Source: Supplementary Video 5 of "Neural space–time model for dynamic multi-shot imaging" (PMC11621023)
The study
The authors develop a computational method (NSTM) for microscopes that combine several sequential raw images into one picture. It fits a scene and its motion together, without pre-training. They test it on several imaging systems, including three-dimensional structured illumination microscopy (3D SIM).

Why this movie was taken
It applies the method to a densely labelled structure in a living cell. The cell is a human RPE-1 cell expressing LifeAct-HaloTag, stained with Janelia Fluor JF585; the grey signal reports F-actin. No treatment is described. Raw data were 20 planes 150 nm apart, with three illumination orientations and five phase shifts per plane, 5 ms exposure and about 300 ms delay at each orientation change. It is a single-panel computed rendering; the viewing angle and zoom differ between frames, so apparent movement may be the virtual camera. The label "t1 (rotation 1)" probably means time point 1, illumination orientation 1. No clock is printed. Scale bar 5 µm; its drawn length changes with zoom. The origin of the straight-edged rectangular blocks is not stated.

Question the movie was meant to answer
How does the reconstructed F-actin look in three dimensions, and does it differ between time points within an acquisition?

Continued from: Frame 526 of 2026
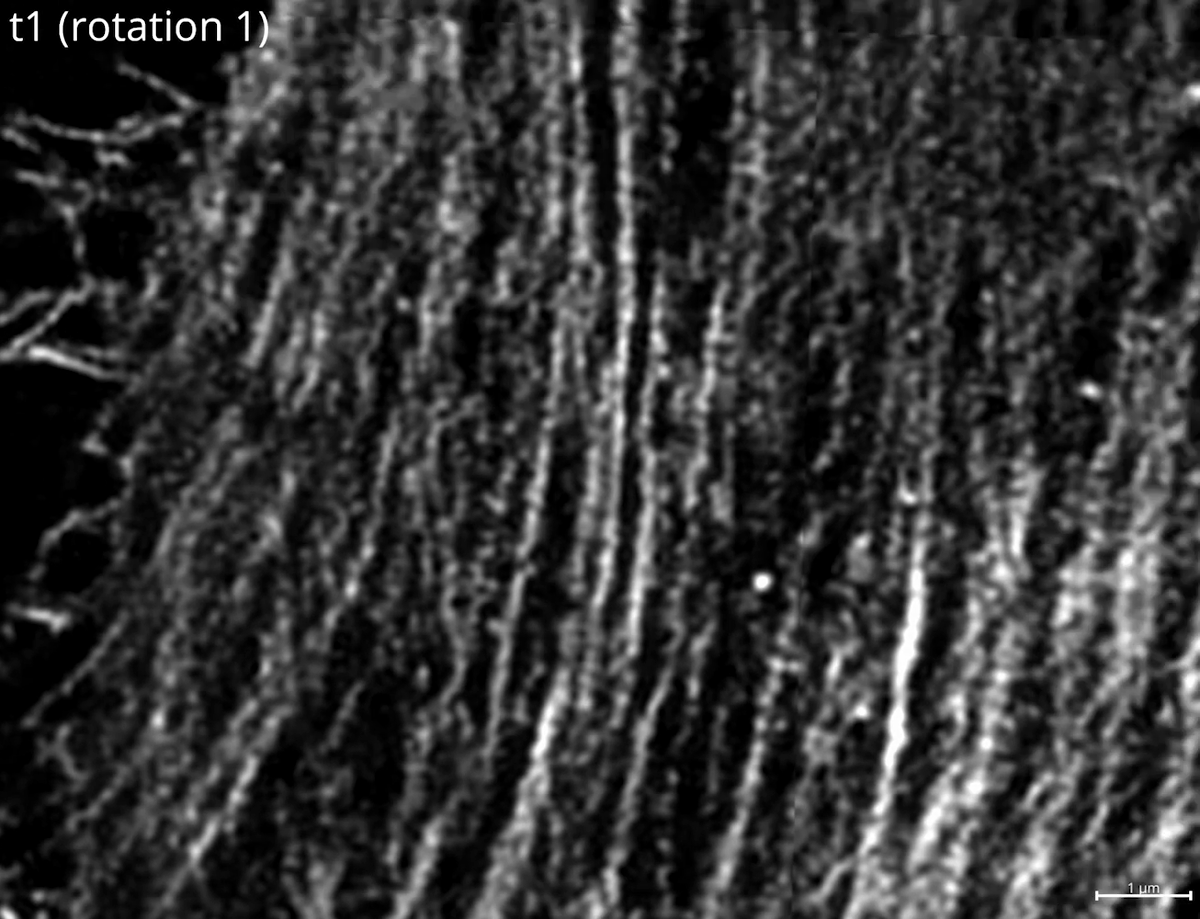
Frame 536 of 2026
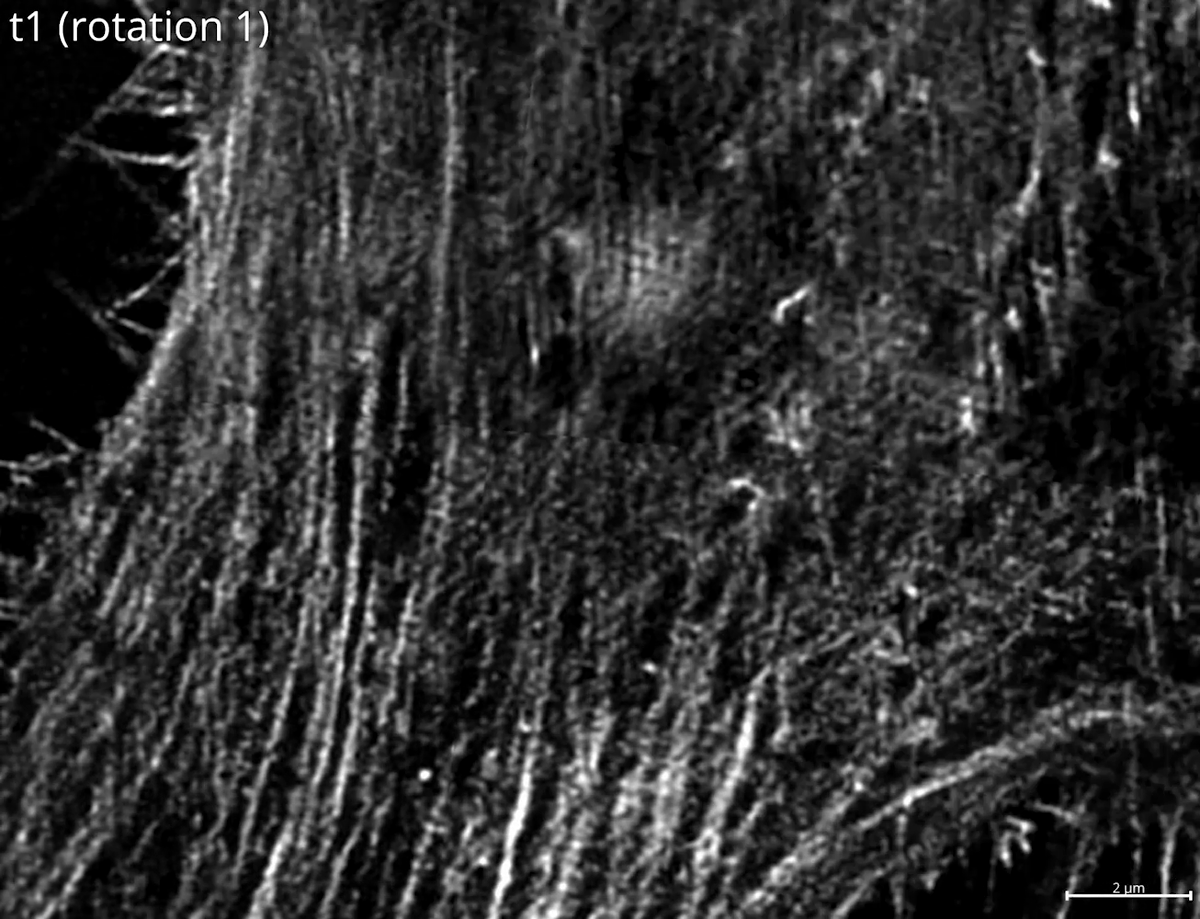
The actin network does not change biologically: the label stays t1 and the dot and bundles keep their arrangement as the camera pulls back by about a third, so the shrinking bundles are not contracting.

The wider view shows how the cell probably balances its tension. Flank bundles run nearly parallel beside one inward-curved edge, then splay where the cell broadens. A thick bundle, roughly 0.4 µm wide, lines a second curved edge. The interior cables fan out between these edges, probably toward an anchored corner of the cell, although adhesions are unlabelled. One cable bends sharply and continues as a thin strand roughly parallel to the second edge, possibly a junction pulled sideways, though overlap could look similar.

Between the cables and that edge lies a criss-crossed mesh, so my tilted-layer explanation for the fading cables weakens: bundles may give way to cortical mesh there. Short rods and hooks farther inside could be small surface ridges or protrusions.

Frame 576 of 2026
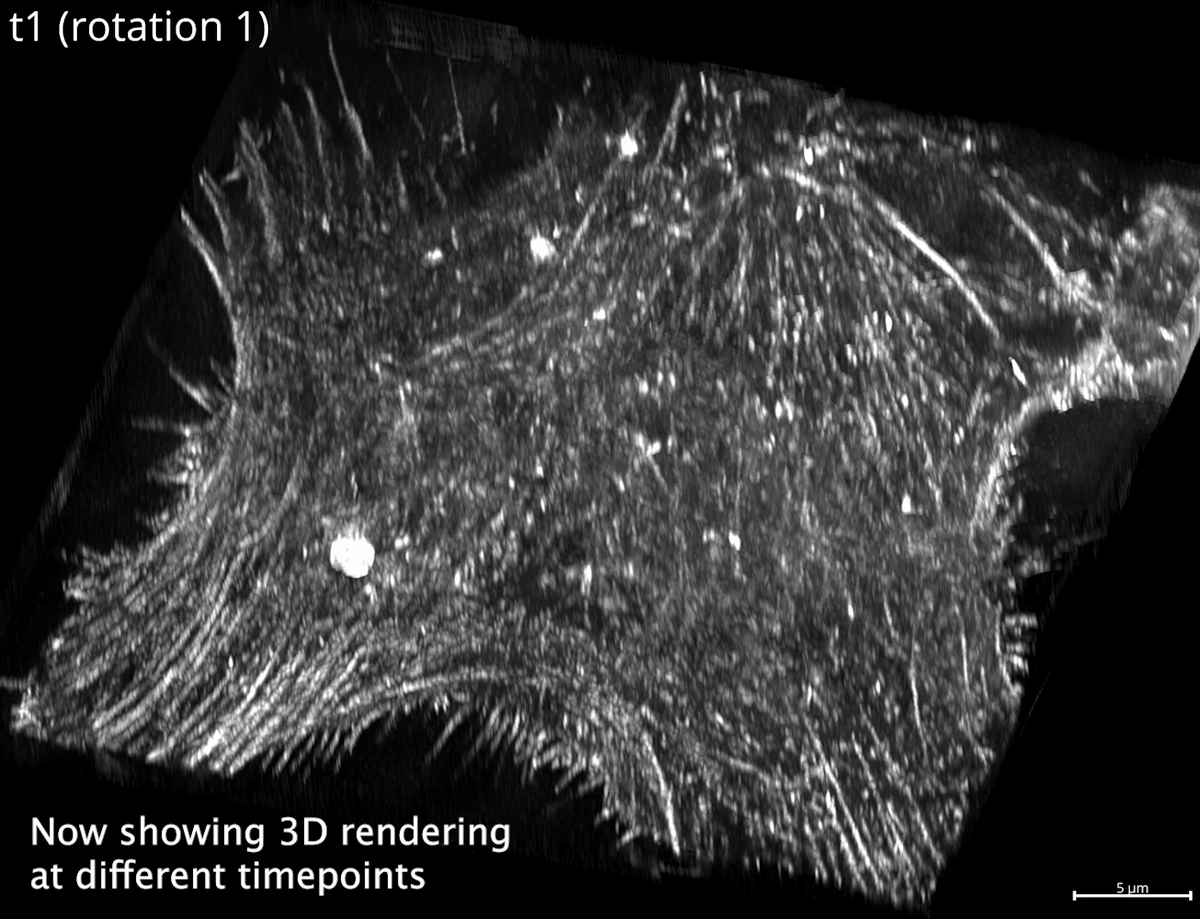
The cell has not advanced beyond t1; the new actin appears because the rendering switches from one plane to the roughly 3 µm deep volume. The hazy patch resolves into the bright, rounded body about 2 µm across, supporting my out-of-plane guess. It could be a small bleb, a ruffle-derived macropinosome or an actin-rich protrusion.

The pulled-back plane showed how tension is probably distributed: bundles radiate across the cell from the same focus seen at the start, while arcs line several concave edges. In the volume, a granular cortex with many short spots veils much of this basal array. Some may be microvilli or endocytic patches, though their shared elongation partly suggests poorer depth resolution. Tall processes along the far margin, and a thick actin-rich rim beside a gap, were faint in the plane, so they lie mostly at other depths.

The flank cables end at the volume's cut edge, so my anchored corner remains unseen.

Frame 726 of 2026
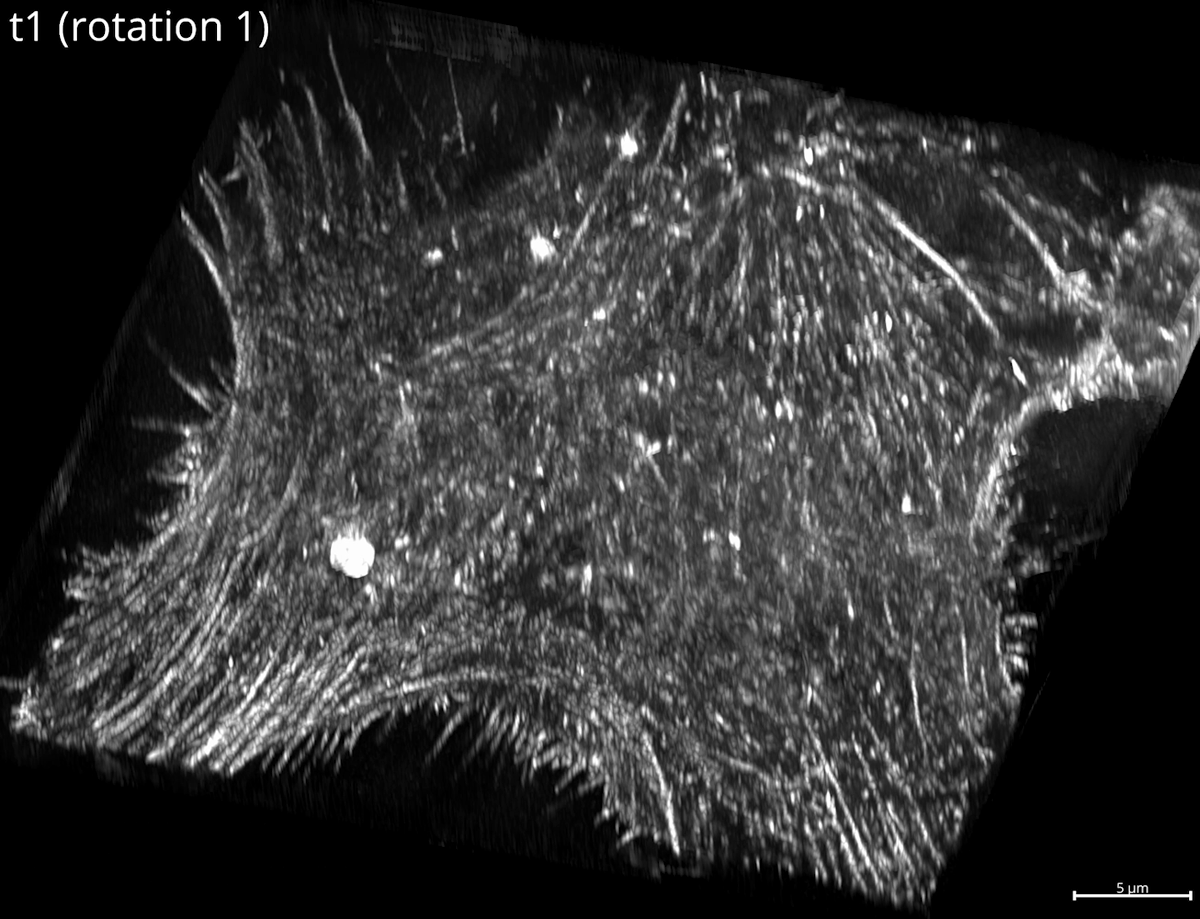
The cell keeps its actin architecture through the three orientations, about 1.6 s from first to last, but the whole network is displaced. From t1 to t3 the fan, its focus and the rim beside the gap shift by about 0.2 µm in this view, while the flank bundles and concave-edge arc shift by only about 0.1 µm. The marginal processes move too, so the edge is not a fixed anchor. Nearly all motion has one general direction, and at the flank it lies along the direction in which spots are stretched, probably the depth axis seen obliquely. Depth movement, from focus drift or the cell settling, could thus add to an uneven sideways shift. No main bundle visibly forms, breaks or changes length, as expected for crosslinked bundles over two seconds.

The 2 µm rounded body shifts by less than 0.15 µm and does not visibly swell. Blebs in other cells often swell within seconds, so a rapidly expanding bleb becomes less likely; a macropinosome, a retracting bleb or a stable protrusion remain possible. Its brightness is saturated, hiding internal change. The final t1 is replay, not recovery.

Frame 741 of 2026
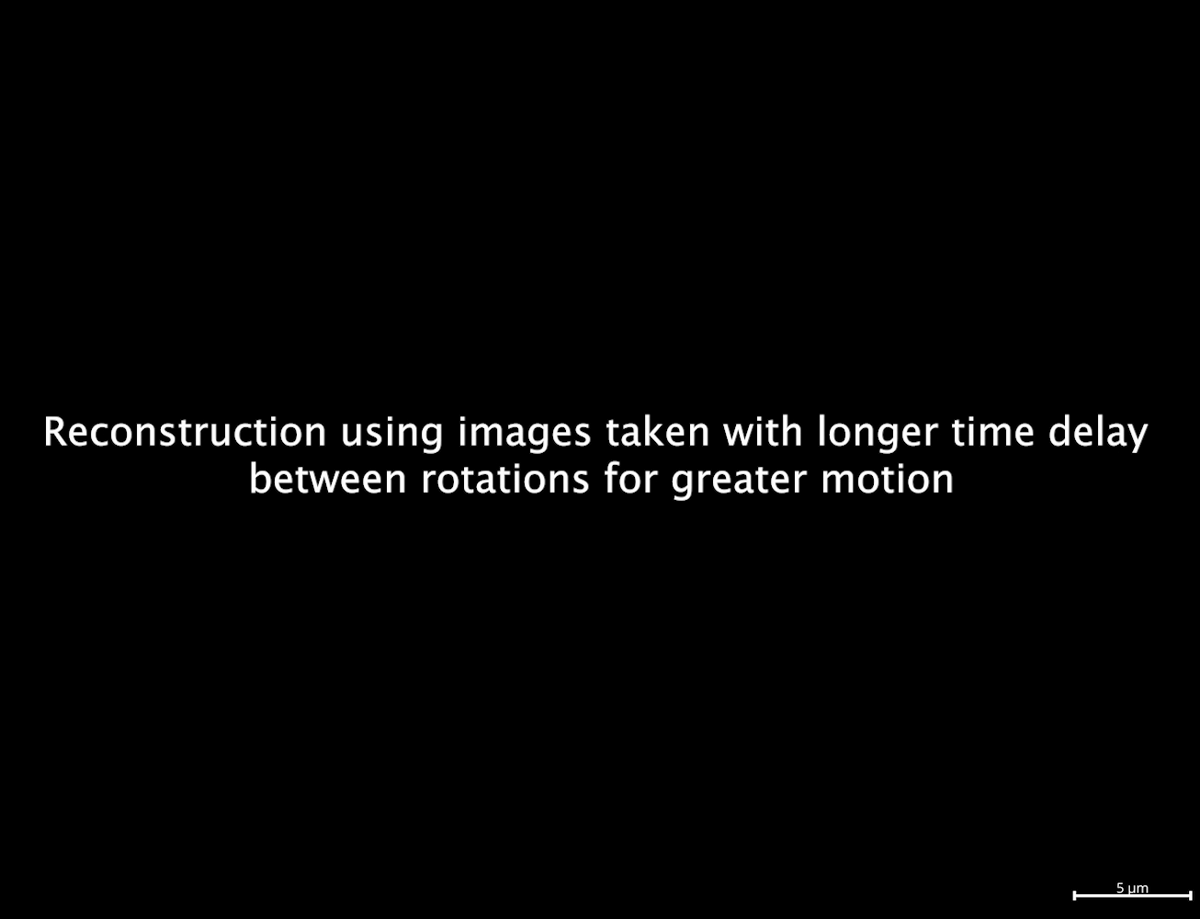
The cell shows no biological event here: its actin drops out because the rendering ends, and a title announces a reconstruction from images taken with a longer delay between illumination orientations. The delay is not stated, nor whether this is the same cell, so the roughly 0.8 s spacing I used for speeds should not be carried forward.

The longer wait offers a useful test of the small displacements seen so far. If internal tension, flow or drift carries the network steadily, displacement should grow with the delay, and its regional pattern, larger in the fan than at the flank, should persist. Mismatch between orientations has no such reason to scale with time. Scaling alone will not separate strain from drift, because both accumulate. More time also favours seeing slower processes, such as filopodia extending or bundles sliding. However, a method that describes change as motion of a scene could render local actin assembly or disassembly as displacement, so greater apparent motion will not by itself prove transport.

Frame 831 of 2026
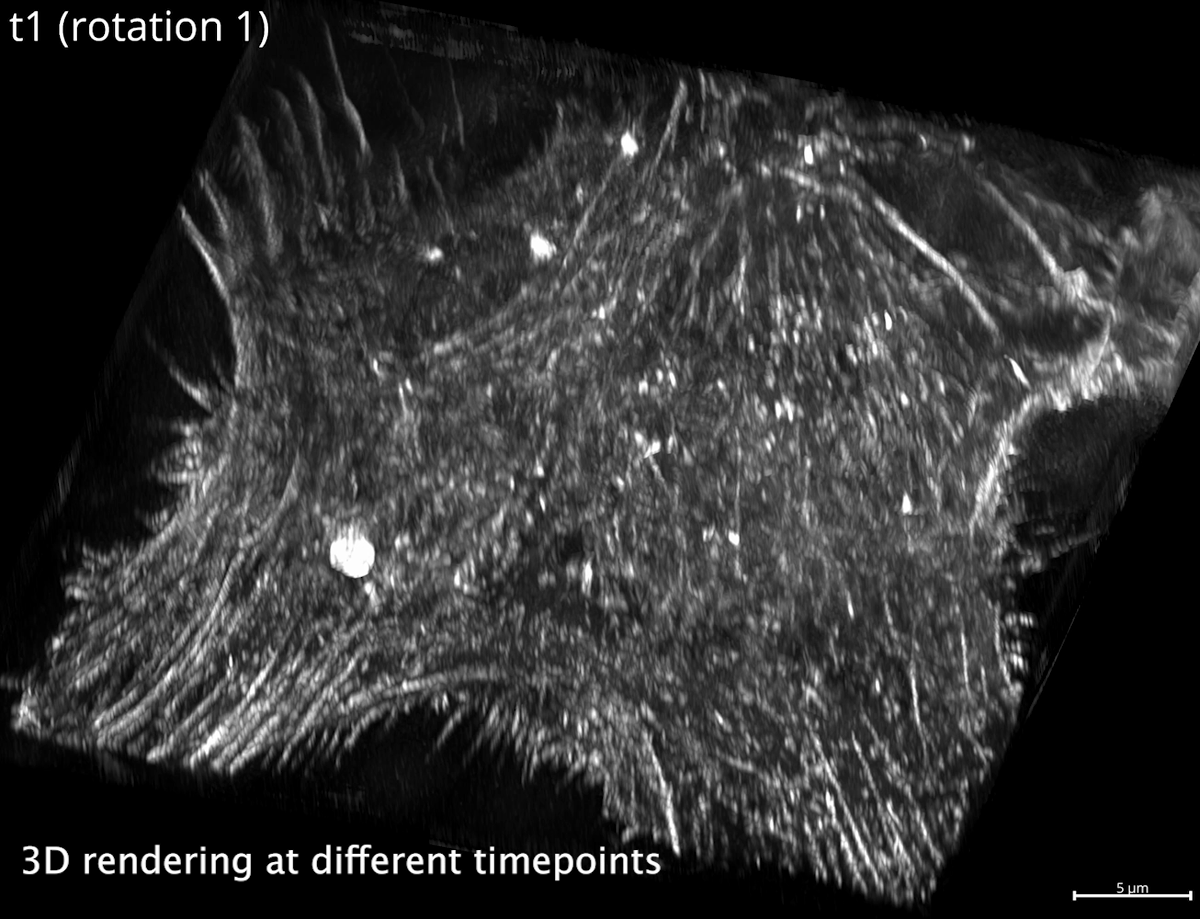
The cell appears to be the same one: its actin again shows parallel flank bundles, arcs lining concave edges, cables radiating from the main focus, tall marginal processes and the rounded body, still about 2 µm across. This settles my doubt about cell identity, but only t1 is shown, so no greater motion can be seen yet. Most structures lie within about 0.05 µm of their places in the first t1, closer than that acquisition's own t3, so the two t1 views probably share raw images or were recorded close together. The match therefore says little about how long bundles or body persist.

The flank bundles carry crosswise striping roughly 0.3 µm apart. In other non-muscle cells, myosin and α-actinin alternate along stress fibres about every 1 µm, so this is too fine to be that contractile repeat. Similar grain fills the surrounding cortex, so the bundles' beaded look more likely comes from reconstruction than from uneven crosslinking.

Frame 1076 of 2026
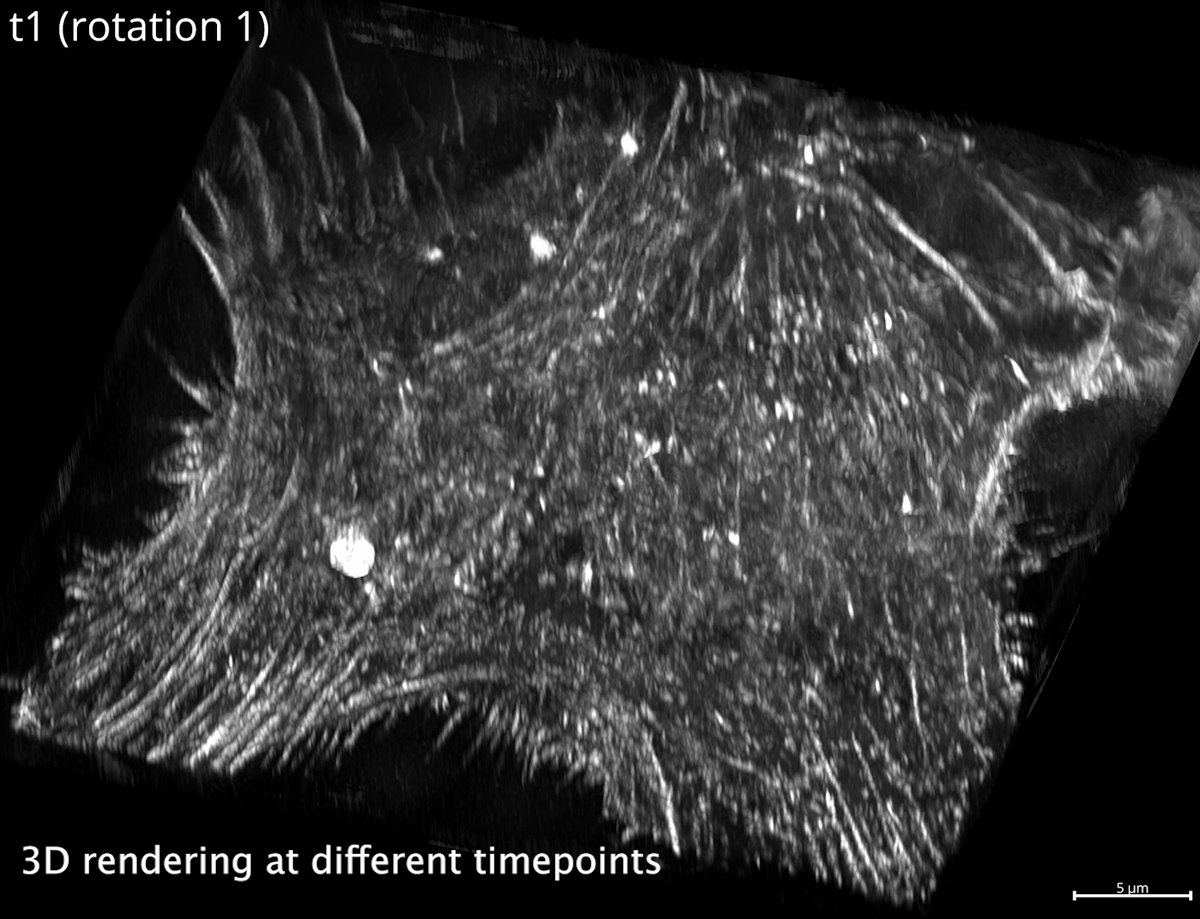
With the longer, unstated delay, the cell's actin is displaced much further: from t1 through t2 to t3 the fan and the actin-rich rim beside the gap shift by about 0.6 µm, mostly one way. The rounded body moves about 0.4 µm and the flank bundles and lower arc about 0.25 µm, so the displacement is not uniform.

Most regions move between two and three times as far as in the shorter acquisition, with the same ranking, fan over flank. That fits steady real movement better than simple orientation mismatch. The flank and arc move almost purely along the stretched, probably depth-axis direction, so depth drift or settling of the whole cell seen obliquely probably contributes; the extra sideways shift of the fan leaves room for local strain. Neither a speed nor myosin-driven flow can be inferred.

The bundles, arcs and body survive without visible breakage or swelling. Several small cortical spots change shape or brightness, perhaps as microvilli bend or actin foci remodel, though depth change or reconstruction could do the same. Each return to t1 is replay, not recoil.

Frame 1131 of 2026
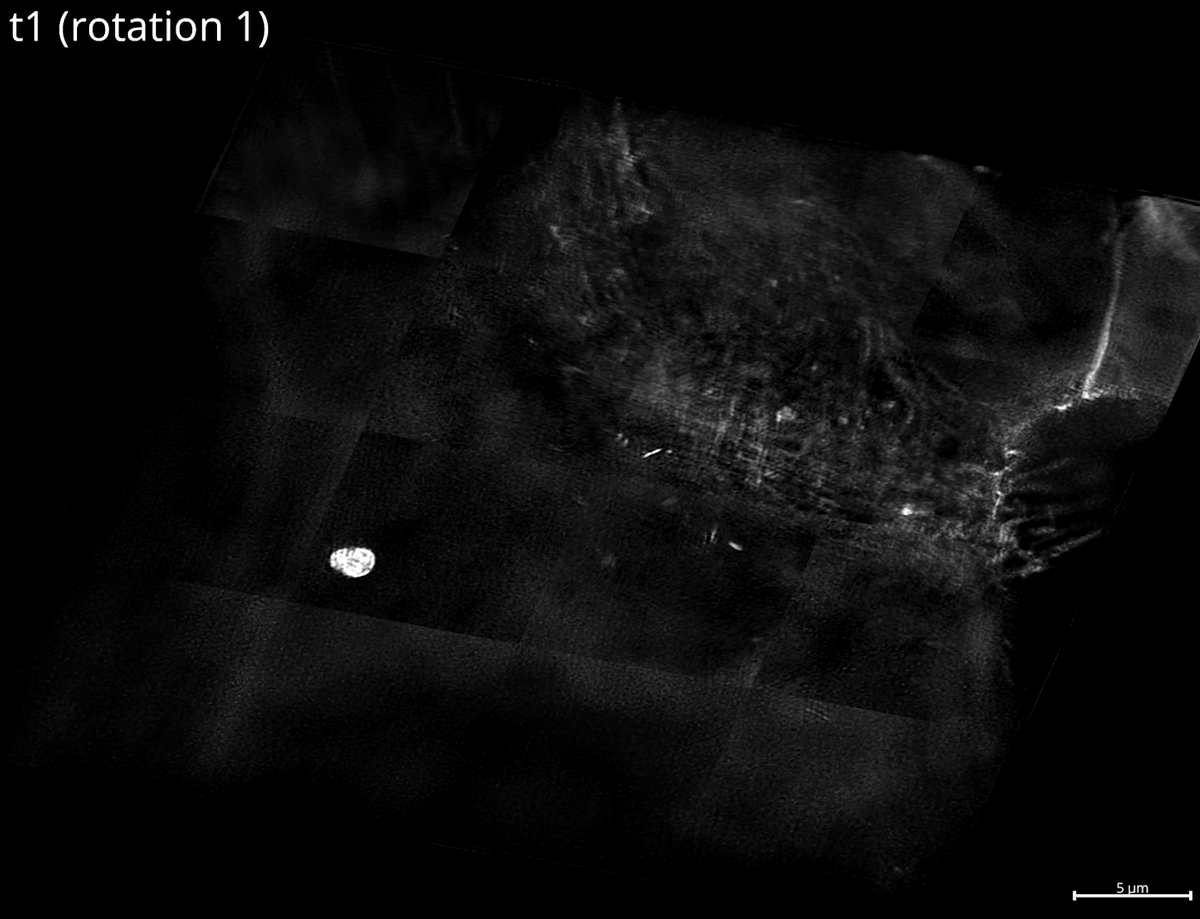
The cell has not changed in time; the view switches from the whole volume to one t1 plane, so the vanished flank bundles have not disassembled. They lie at another depth, and since stress fibres in spread cells are mostly basal, this plane probably cuts higher through the cell. Actin mesh remains only over a broad central region, as expected if the cell is domed, perhaps over the unlabelled nucleus, while the thin flanks lie below. The fine crosswise grid there could be reconstruction pattern.

The rounded body is sharp here, about 2 µm long, and filled with mottled signal instead of ringed. A fluid-filled macropinosome or bleb would usually show an actin shell around a dim interior, so both become less likely, and a dense protrusion or labelled aggregate more likely, unless the plane grazes its cap.

The rim beside the gap narrows to a thin, beaded margin with finger-like processes a few micrometres long. At this height they may not be retraction fibres lying on the substrate; raised filopodia or links to a neighbour remain possible.

